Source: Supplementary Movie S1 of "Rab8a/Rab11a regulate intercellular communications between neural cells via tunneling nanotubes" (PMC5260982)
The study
The authors culture primary Schwann cells from the sciatic nerves of 1-day-old Sprague-Dawley rats. They ask whether the cells are linked by tunneling nanotubes (TNTs: thin, F-actin-based membrane tubes that connect cells without touching the substratum), what these might carry, and whether the small GTPases Rab8a and Rab11a matter for them.

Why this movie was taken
It is part of the basic description of Schwann cells in culture, before the labelling and knockdown experiments. It is a single greyscale panel of living cells in transmitted light with a relief look (apparently DIC); no fluorescent marker is shown. No drug or siRNA treatment is stated for it. Cells were kept at 37 °C and 5% CO2. The methods give 15 min intervals for 24 h for bright-field films of TNT timing, and 3 min intervals for up to 3 h for others; which applies here is unsure. A small clock at lower left is hard to read. The scale bar at lower right has no printed length.

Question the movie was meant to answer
Do thin tubes connect living Schwann cells, and how do any such connections behave over time?

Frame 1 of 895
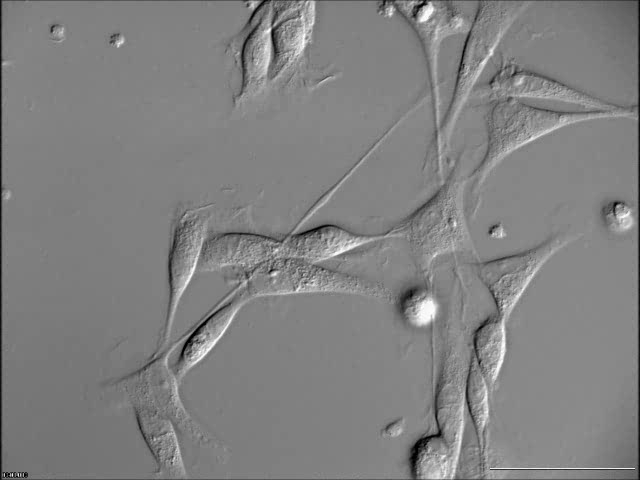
These are Schwann cells from newborn rat sciatic nerve, the glia that line up along axons and later wrap them in myelin. Without axons, most become bipolar spindles (PMC3522601) whose microtubule- and actin-supported processes extend, retract and explore, and they tend to align with one another. The film asks whether, beyond these ordinary processes, thin F-actin tubes bridge cells above the substratum, and whether such bridges form, persist or break.

At the start the cells already form a sparse, branching network: spindle-shaped bodies overlap or meet end to end through tapering processes, leaving bare substratum between the chains. Broader, flatter cells sit at the junctions; these may be spread Schwann cells or contaminating fibroblasts, which shape alone cannot settle. Fine fibres and thin lamellae fringe several cells, including the upper pair, probably as retraction fibres or exploratory protrusions. A few rounded bodies may be loosely attached, dividing or dying cells.

The best candidate bridge is a long, nearly straight strand that runs from the upper cells across open substratum, crosses the central chain and continues to a flat cell on its far side. Its straightness suggests tension, but it looks thicker near the chain, so it could be a drawn-out process. One DIC plane cannot show whether it hangs free, contains F-actin or joins two cytoplasms.

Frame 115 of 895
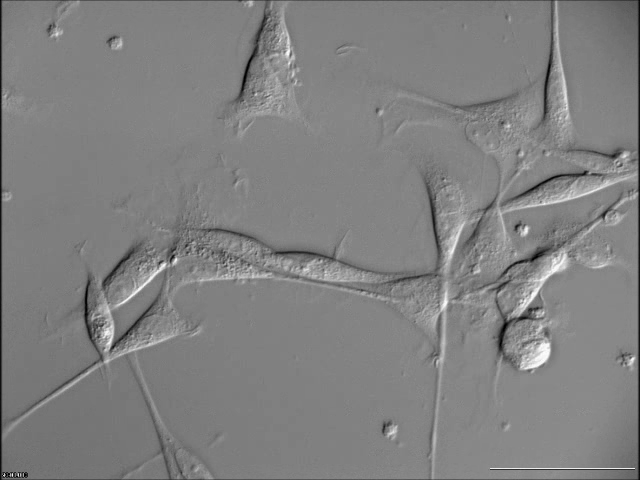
The Schwann cells keep rebuilding their network, and the long strand behaves as a tensioned cell-to-cell bridge that lasts about 1.5 h and is then lost within one 3 min step. As the flat cell and the upper cells migrate, the strand sweeps sideways while most of its length stays straight, apart from an early bend near its upper end, and both cells are drawn into pointed corners where it attaches. A tube stuck to the substratum could hardly slide this way, so it is probably suspended, as a TNT would be. Small beads appear on its upper half shortly before it goes, and a knob stays on the upper cell's tip while the corners relax, suggesting rupture or detachment under pull. It may still have been a drawn-out process, since neither actin nor an open lumen can be seen.

Meanwhile, the rounded cell at the central junction flattened and spread, so it was alive. Beside the right-hand cluster, two overlapping spindles suddenly retract together into one large rounded mass. It is larger than other rounded cells and forms in about 3 min, so sudden loss of adhesion by both cells fits better than mitotic rounding of one.

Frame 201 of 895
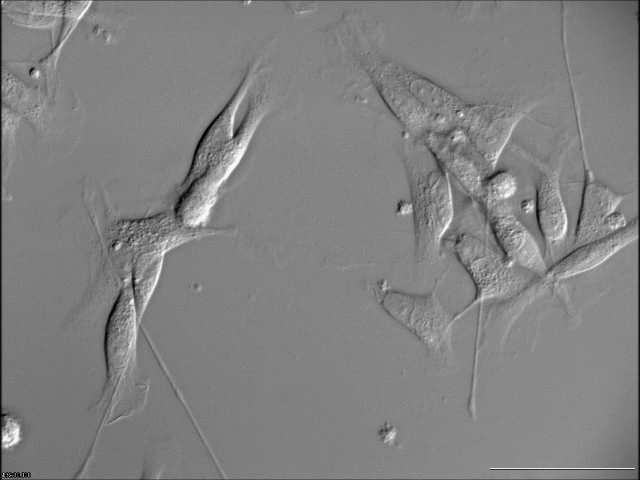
The Schwann cells now show one way thin bridges arise: cells that were touching pull apart and draw their last contact into a strand. The central chain empties as its cells crawl or contract toward opposite groups, leaving a rounded cell on the left group tethered by thin, straight strands, one to an upper cell of the right cluster and one to a flat cell below it. The upper strand goes first. The lower link lengthens, shows two near-parallel threads for a time, then is lost too, leaving a short pointed stub on the left group. This fits TNT formation by cell dislodgement, known from other cell types (PMC13237313), though retracting tails could look the same.

A long, smooth process below the central crossing fails differently: within one 3 min step it snaps, shortens and gathers into beads, and by the next it is gone. So here beading comes with release. A tapered process below the left group has meanwhile thinned into a longer, straight strand as its cell moved out of view, and it still persists, so bridge lifetimes differ.

The large rounded mass parts into two round bodies within minutes, which respread side by side. A division would look like this, but the mass formed from two overlapping spindles less than 10 min earlier, so they are more probably those two cells separating again.

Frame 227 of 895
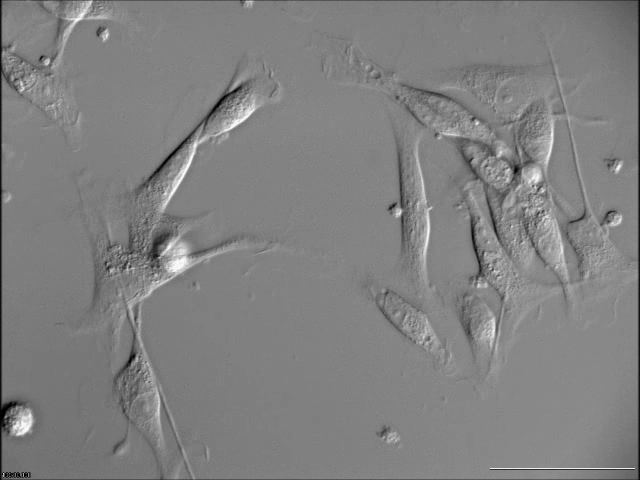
A cell in the left group loses most of its adhesion beside a bridge that survives its neighbours' movement. The lower cell of the upper pair draws in to a smooth, tall sphere while its neighbours stay spread. Mitotic rounding is possible, but the outline remains a single circle; its bright and dark halves are what DIC relief makes of a tall cell, and I see no furrow or separated daughters.

Of the two strands below this group, one is lost late, leaving a short, bulb-tipped stub on the lower spindle, as expected if a tensioned tube or tail breaks and recoils. The other pivots as that spindle crawls away but stays straight, so it is probably suspended.

The stub left by the earlier broken bridge did not simply retract: the flat cell extends it into a long, thickening process toward the right cluster, with no clear contact yet. In that cluster, the upper strand's far end has come into view, apparently free, so straightness alone does not prove a bridge.

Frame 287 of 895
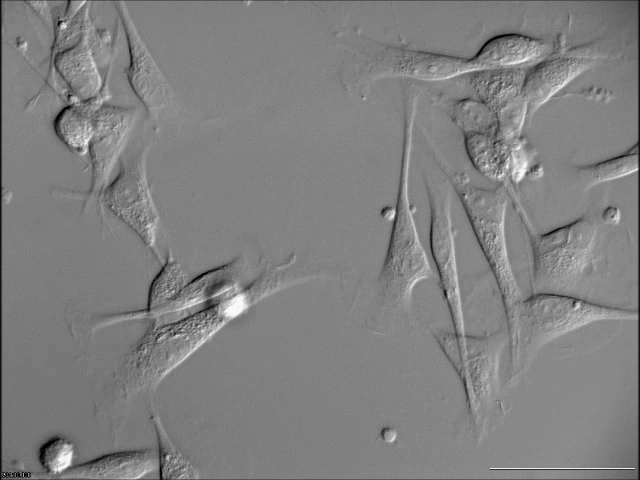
The left group is now joining the upper-left cells through a migrating Schwann cell rather than a lasting thin tube. The upper spindle slides back down its neighbour and keeps a long, tapering process behind it for most of the interval; this process briefly seems to meet one from a descending upper cell, end to end, but the link is gone by now. Another cell crawls out of the left group and meets the upper-left cells. A thin strand beside it turns beaded and is then lost, while a short, taut tether still joins it to the group it left, again as cell dislodgement predicts.

The rounded cell stays a single sphere throughout, about an hour after it rounded, with no furrow or daughters, so ordinary division looks less likely. A neighbouring flat cell lengthens beneath it late and hides part of its outline.

The pivoting strand is lost, though a faint tether still seems to reach the lower spindle. The process toward the right cluster makes no clear contact, so outgrowth alone has not produced a bridge there.

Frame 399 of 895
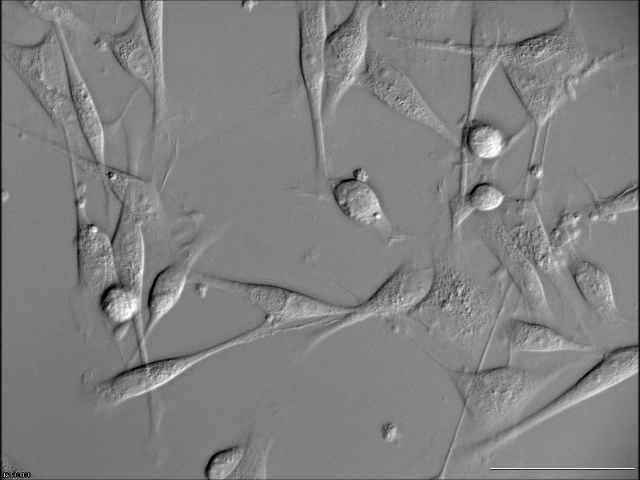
The left group and the right cluster now join, mainly because whole Schwann cells move together and their processes meet. The left cells first stack into an aligned chain along the long process, and its tip reaches a cell from the right cluster about midway through. So the process I said had made no contact probably guided or anchored a broader junction, rather than becoming a thin tube.

New strands then appear as cells leave. The flat cell at the chain's far end pulls away, drawing its contact into long, thin connections that persist as it narrows into a spindle. In the right cluster, a spindle crawls out of view and trails a long, straight strand behind it. Both fit dislodgement, although a trailing process would look the same and neither is clearly suspended.

Cells along the chain round up and respread without visible daughters, favouring transient loss of adhesion. Two separate spheres now sit in the right cluster; their separation alone does not show division.

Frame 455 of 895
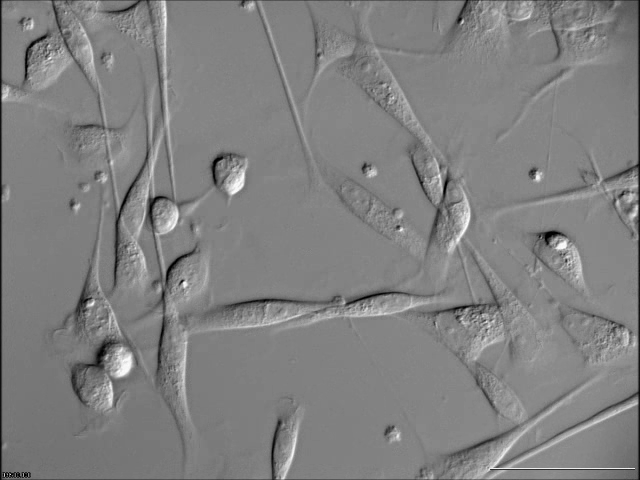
The Schwann cells now make and break strands as they crawl apart, while their broad junctions last longer. In the right cluster, the long trailing strand goes first. The upper cells then move away and draw two taut strands into a V that converges on the upper sphere. Both are lost before that sphere respreads, following the lower one, so neither showed signs of dividing.

The lower-left spindle loses its place in the chain: its process thins, becomes irregular and is lost as its body rounds up beside an older sphere. Those paired round cells are therefore neighbours, not daughters. The remaining central pair straightens and still bridges the groups.

One small cell crawls out of the left group and rounds up. A short process now spans toward it from a rounded cell that descended from above, possibly a new bridge. The long upper process pivots about its tip near the flattened cell as its body leaves, suggesting an anchored tip on a largely free shaft.

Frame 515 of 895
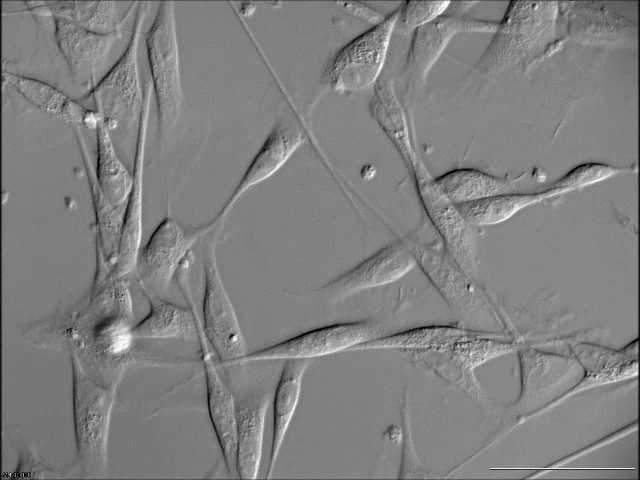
Most new links this interval come from whole Schwann cells respreading and crawling into contact, while the fine strands stay short-lived. The small rounded cell beyond the left group elongates into a spindle. The short process I suggested as a new bridge to it breaks up and is lost early. Instead the spindle itself spans the gap: its upper tip reaches the long upper process, and later its tail meets a left-group cell.

On the right, an incoming spindle holds out its leading process and its body follows, as expected when a cell's nucleus is carried forward behind an exploring tip. It ends up against a cell that rounded up, left the central cells and respread.

The central pair shifts away from the left group and draws its junction into a long, thin tail that still reaches back. This again fits dislodgement, but could be an ordinary trailing process. One of the paired round cells respreads while its neighbour stays spherical, so adhesion is controlled cell by cell.

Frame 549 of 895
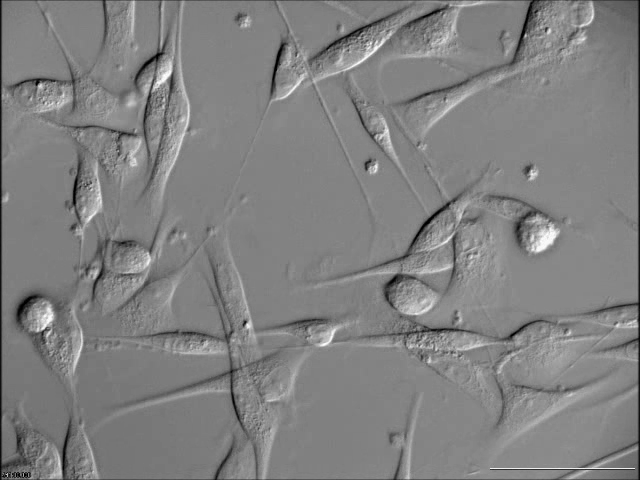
The Schwann cells now give one of the clearest sequences so far for a thin bridge drawn out of an existing contact. The spindle spanning the left gap crawls toward the upper pair and meets it, while its tail thins steadily from a broad process into a fine, straight thread, still reaching the flat left-group cell, whose corner is pulled to a point. Membrane is probably being stretched over a shrinking cytoskeletal core, though an open lumen or F-actin cannot be seen. Similar strands link the spindle descending from above and its neighbour to the right cluster.

The central chain meanwhile exchanges members: its left spindle lifts away, rounds up quickly and settles by the right cluster, while a left-group cell elongates along the line and a small cell from below shortens, then respreads into it. The junction thus seems to outlast its individual cells. The long upper process now ends freely, so its anchored tip has let go. The left sphere stays round, and another rounds up on the right; neither visibly divides.

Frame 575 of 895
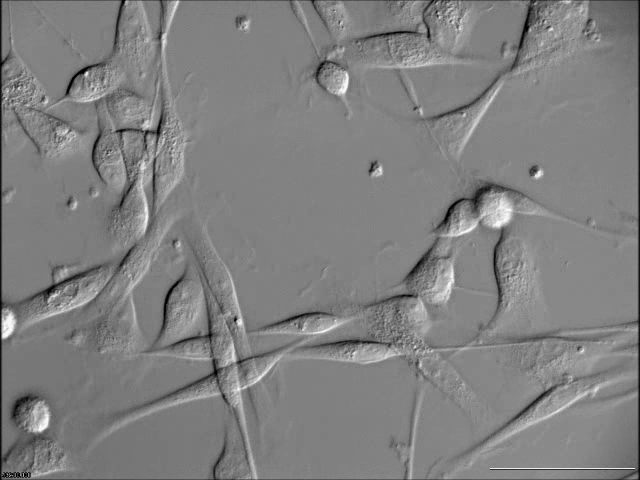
The Schwann cells lose the drawn-out bridge and form a similar one elsewhere, which supports dislodgement as a repeated route but a short-lived product. The fine thread from the upper pair to the flat left-group cell fades within the first frames as its spindle keeps moving away, and the cell's pointed corner later relaxes. The spindle descending from above then withdraws its long process from the right cluster and rounds up, leaving a short tail, so that link ends by retraction rather than an obvious snap.

Within the right cluster, overlapping cells slide apart, and a short, straight strand now spans the gap to the flat cell. It is probably their last contact under tension, though a retraction fibre is possible. The right sphere travels intact to a neighbour that later rounds, so this pair is not daughters.

Left-group cells meanwhile elongate into a broad end-to-end chain reaching the upper-left cells, a sturdier connection made by whole-cell movement.

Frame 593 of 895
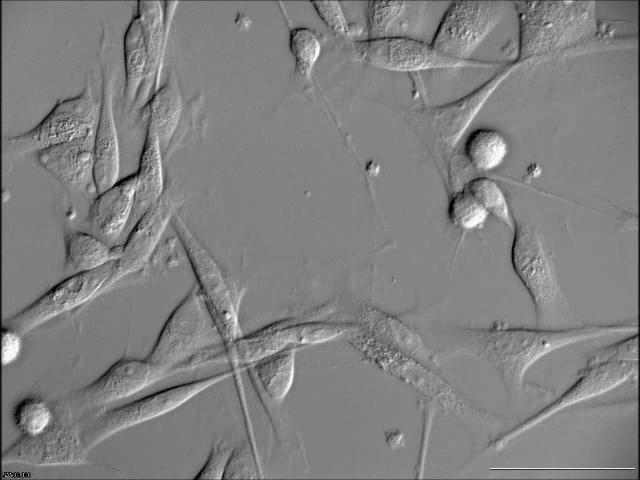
The Schwann cells now show a second possible route to a thin connection: outgrowth, rather than pulling apart. The rounded cell that withdrew its process sends a long, straight, slightly beaded strand into open substratum, past a speck of debris, toward the central chain. A short, wavy tip appears first, and the strand passes the debris within about 6 min while the body moves little, so dislodgement explains it poorly. It heads back along the line of the process the cell withdrew, so a retraction fibre left there cannot be excluded, but the tip's advance from image to image favours growth. It resembles a filopodium, probably driven by actin polymerisation, but I see no contact with a partner, so it is not yet a bridge.

In the right cluster, the short strand to the flat cell is lost as its cell contracts, leaves bristle-like fibres, rounds up and is pulled against its neighbour; those bristles favour retraction fibres. The older sphere separates, and its tapered process thins to a thread. Again, neither sphere divides.

The lower central spindle withdraws too, becoming a teardrop with a faint thread toward the right, but its partner keeps the junction intact, supporting the idea that broad junctions outlast individual cells.

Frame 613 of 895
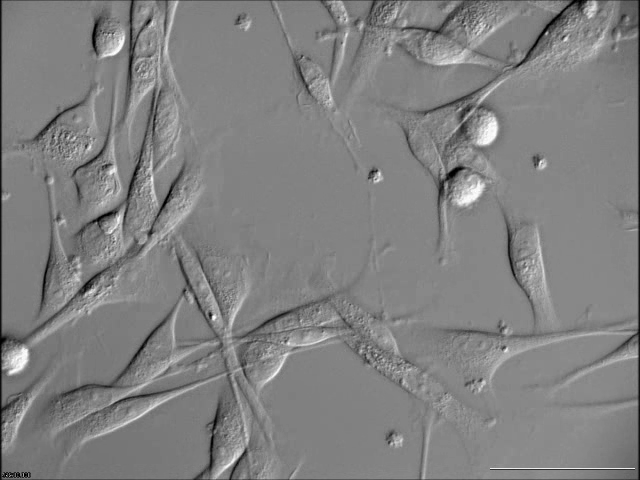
The outgrown strand now probably becomes a bridge, and the cell that made it starts to follow it. Early on, its far end extends past the debris and reaches the central chain, where it bends into a cell's thin edge, so my "not yet a bridge" no longer holds. The cell then elongates from a teardrop to a spindle along the strand, whose near part thickens into a process while the far part stays thread-like. The strand may thus be a pioneer filopodium that microtubules and cytoplasm enter later, rather than a lasting TNT. One focal plane cannot show fusion with the chain.

Dislodgement continues in the left group: a spindle abruptly rounds up and moves toward the upper-left cells, still tethered to a neighbour by long, taut strands.

In the right cluster, the sphere's thread is lost early, and a bulb-tipped process grows out beside the lower sphere, roughly along its earlier fibre. Both spheres stay round, without dividing, as the teardrop cell between them flattens.

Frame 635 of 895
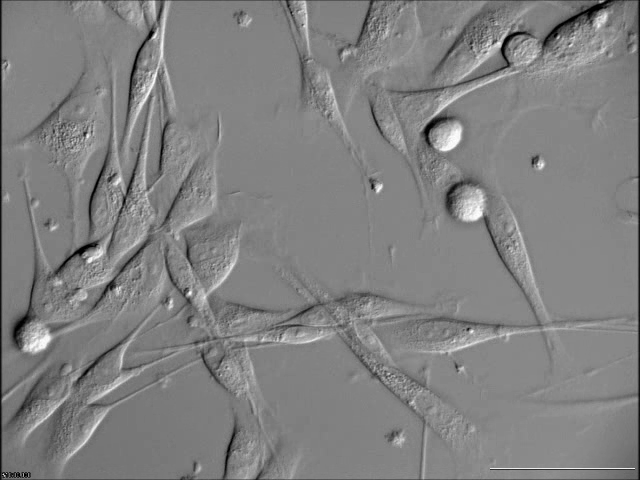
The Schwann cells again turn broad contacts into thin bridges by pulling apart, here slowly enough to follow. The two spindles below the left group shift away from the central crossing; the lower one's stout process narrows steadily to a fine, straight strand that still reaches it, while curved edges between the upper one's processes suggest tension. A trailing process remains possible, as no lumen is visible.

The outgrown strand persists faintly and looks straighter, probably pulled taut. Its cell's leading process reaches the debris but the body barely advances, so this link now outlasts several earlier ones without yet becoming a broad process.

Cell shape changes faster elsewhere. A right-cluster spindle rounds up within a few frames, then shifts along a neighbour's process without visibly dividing. A cell from below rounds, moves into the central crossing and elongates, while the flat cell farther along narrows to a spindle, so the chain keeps renewing itself. The lower sphere's bulb-tipped process is lost, but an elongating spindle now meets that sphere.

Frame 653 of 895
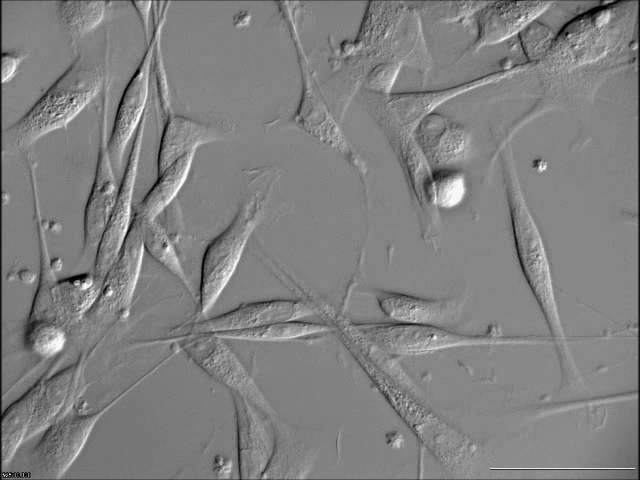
The Schwann cells replace broad contacts with fine ones as several flat cells contract into spindles. A small left-group spindle slides away from the central crossing, and its stout lower process narrows steadily to a short, straight thread that still reaches it, again as dislodgement predicts. Of the two strands reaching the crossing from the spindles below, the upper is lost while the lower persists, finer and straight.

The outgrown strand survives a change of partner. A chain cell near its far end shortens and pulls out to the right, yet the strand remains, now bowed and thicker near the chain. Bowing argues against the tautness I suggested; the strand may be slack, or held partway along. A fine fibre still runs from its lower end toward the departing cell, though continuity is unclear.

In the right cluster, the upper sphere flattens without dividing, while the lower one stays round and shifts away from the spindle that met it. That spindle extends upward instead, nearing an arched process from the upper cells, without clear contact.

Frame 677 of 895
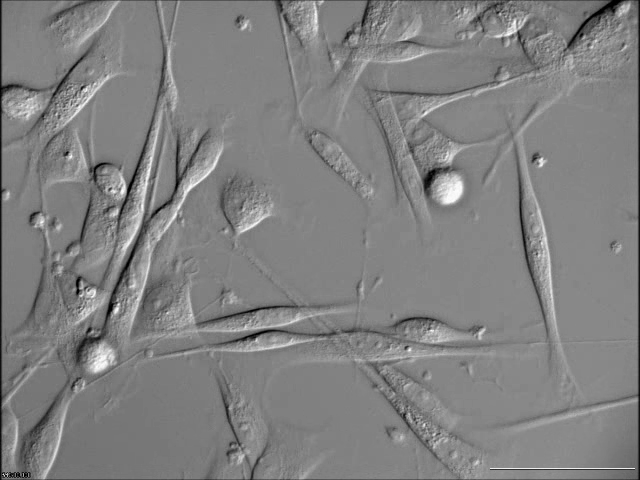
The Schwann cells renew the network this time by crawling across one another, and their tethers do not all survive. The small left-group spindle, which I follow by a granule, shortens toward its neighbours while its thread to the central crossing stretches, fades and is lost. It then passes through the bundle and flattens on the far side. A flat cell likewise leaves the spindles below and crosses to the other side of the central chain within a few frames, so cells that overlap need not be firmly joined. Another spindle withdraws from the crossing into a teardrop, its tail now nearly meeting the tip of the long diagonal process.

The outgrown strand is fainter and straighter as its cell finally advances along it, which again favours a pioneer protrusion, though its continuity is uncertain.

In the right cluster, the flattened former sphere extends a process toward the arched one, which straightens, probably under tension, and now overlaps the spindle's tip. The lower sphere stays round. A left-group cell also rounds up, without visibly dividing.

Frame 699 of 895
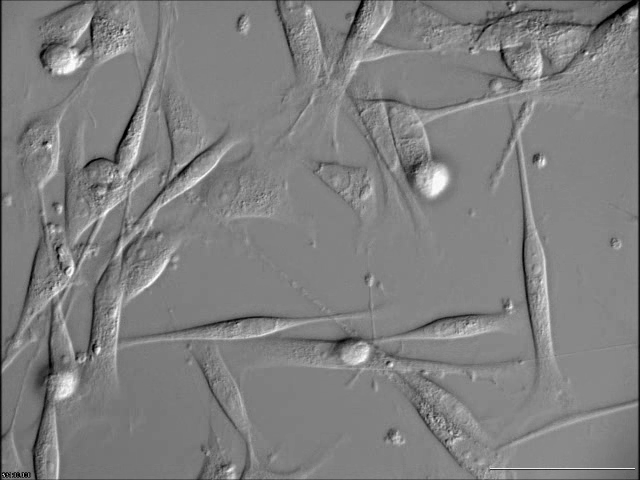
The Schwann cells now convert a broad process into a thin, beaded strand by withdrawing it, while a chain member lets go entirely. The long diagonal process thins steadily as its cell body shortens, leaving a dotted line that still reaches toward the former teardrop, now flattened. The beads may be a pearling instability; tension and uneven membrane composition can bead membrane nanotubes (PMC7018976), and a cytoskeletal core emptying as the cell withdraws is my guess. So this may be a retraction fibre near failure rather than a stable TNT.

The lower chain spindle loses its fine tether to the left group early. Its tail then stays extended for a while before the cell contracts within a few frames to a small sphere at the crossing, probably by actomyosin pull once adhesion fails. Its upper partner keeps the left group joined.

The outgrown strand remains visible below the debris, though its cell shortens and broadens instead of following it. In the right cluster, the former sphere withdraws its process toward the arched one, so that contact was brief. Its round neighbour and the left sphere remain undivided.

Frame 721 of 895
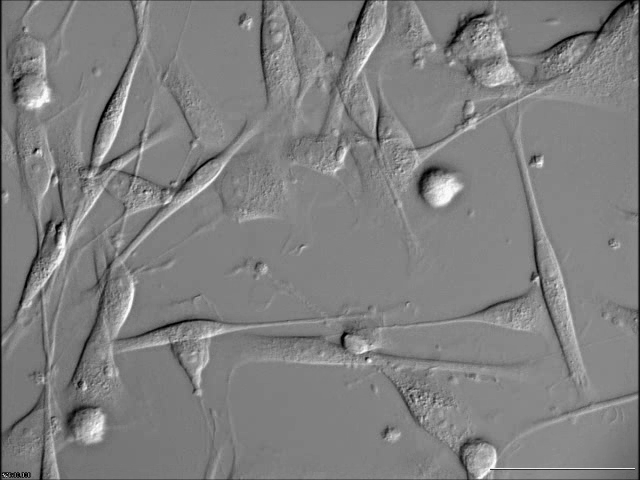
The left-group Schwann cells slide apart and draw out a new thin link, while the beaded strand fails. A flat cell parts from the diagonal spindle but stays tethered to it by a short, straight thread from its pointed corner, as dislodgement predicts. On a longer strand beside it, a swelling shifts steadily down toward the crossing. It could be cargo or a pearl of membrane moving along a tube, but the strand itself may be sliding. A small cell meanwhile slips under a spindle to reach the diagonal one.

The beaded strand lets go at its flat-cell end and gathers into a knob that draws back slowly toward the central crossing, favouring a retraction fibre. The outgrown strand is lost as its cell moves away, so it never became a lasting bridge.

The chain extends instead: its right spindle broadens against the vertical spindle and keeps a thinning process back toward its partner. The right-cluster sphere separates without dividing, while an arched cell above it contracts abruptly, between two images about 3 min apart, as expected of actomyosin recoil once adhesion gives way.

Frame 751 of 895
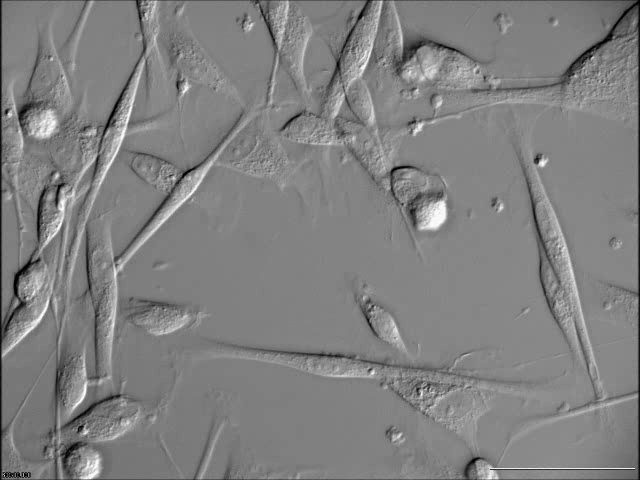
The central Schwann cell chain now comes apart, so I should qualify my view that its broad junction outlasts its cells. The right spindle first contracts to a small body, then re-elongates alongside the vertical spindle. The left spindle meanwhile draws its body back toward the left group, and its process narrows to a long, straight strand that still reaches the small central cell. This fits dislodgement, but the strand fades and is lost by the end, while that cell elongates and leaves the remaining lower spindle.

The flat cell's short tether fails at its diagonal-spindle end, and its knob draws back toward the flat cell, as a released retraction fibre would. A neighbouring cell's corner thread lasts longer, then goes as that cell becomes a smooth oval.

In the upper right, a contracted cell moves away from the large cell, leaving fine, straight strands between them, possibly new bridges. The small cell below the chain rounds, crosses it and respreads on the far side, without visible division.

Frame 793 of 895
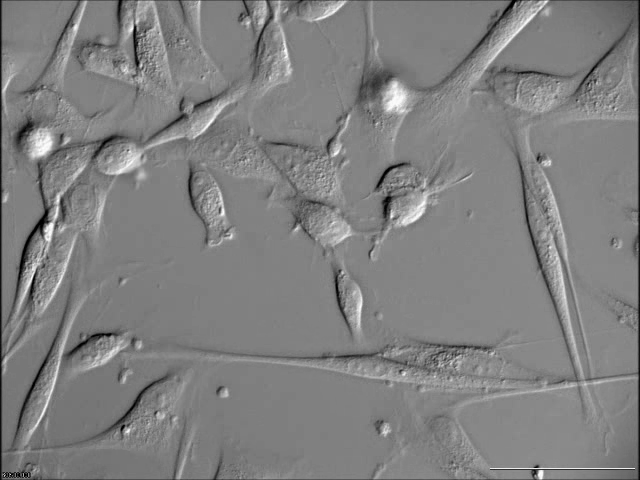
The right-cluster sphere finally respreads, and the Schwann cells rebuild broad chains while thin links form between separating partners. The sphere and its neighbour leave the upper cells together. The sphere stays round for a while, then flattens with bristle-like edges and no visible division, so its rounding was reversible. As the two part, short, fine strands span the gap and one still seems to reach, again as dislodgement predicts. A cell sliding down from above settles against the flat left-group cell and the former sphere, forming a compact chain whose lower end nears the small central cell.

Higher up, a lumpy link to the bright sphere thins, beads and breaks, and one end curls into a knob, favouring a retraction fibre. A broad process entering from outside the view now reaches that sphere.

On the left, the diagonal spindle abruptly shortens and loses its lower contact, and a nearby spindle probably rounds up beside it. The lower chain's process lengthens toward a small left-group cell, so the chain lost earlier may be rejoining.

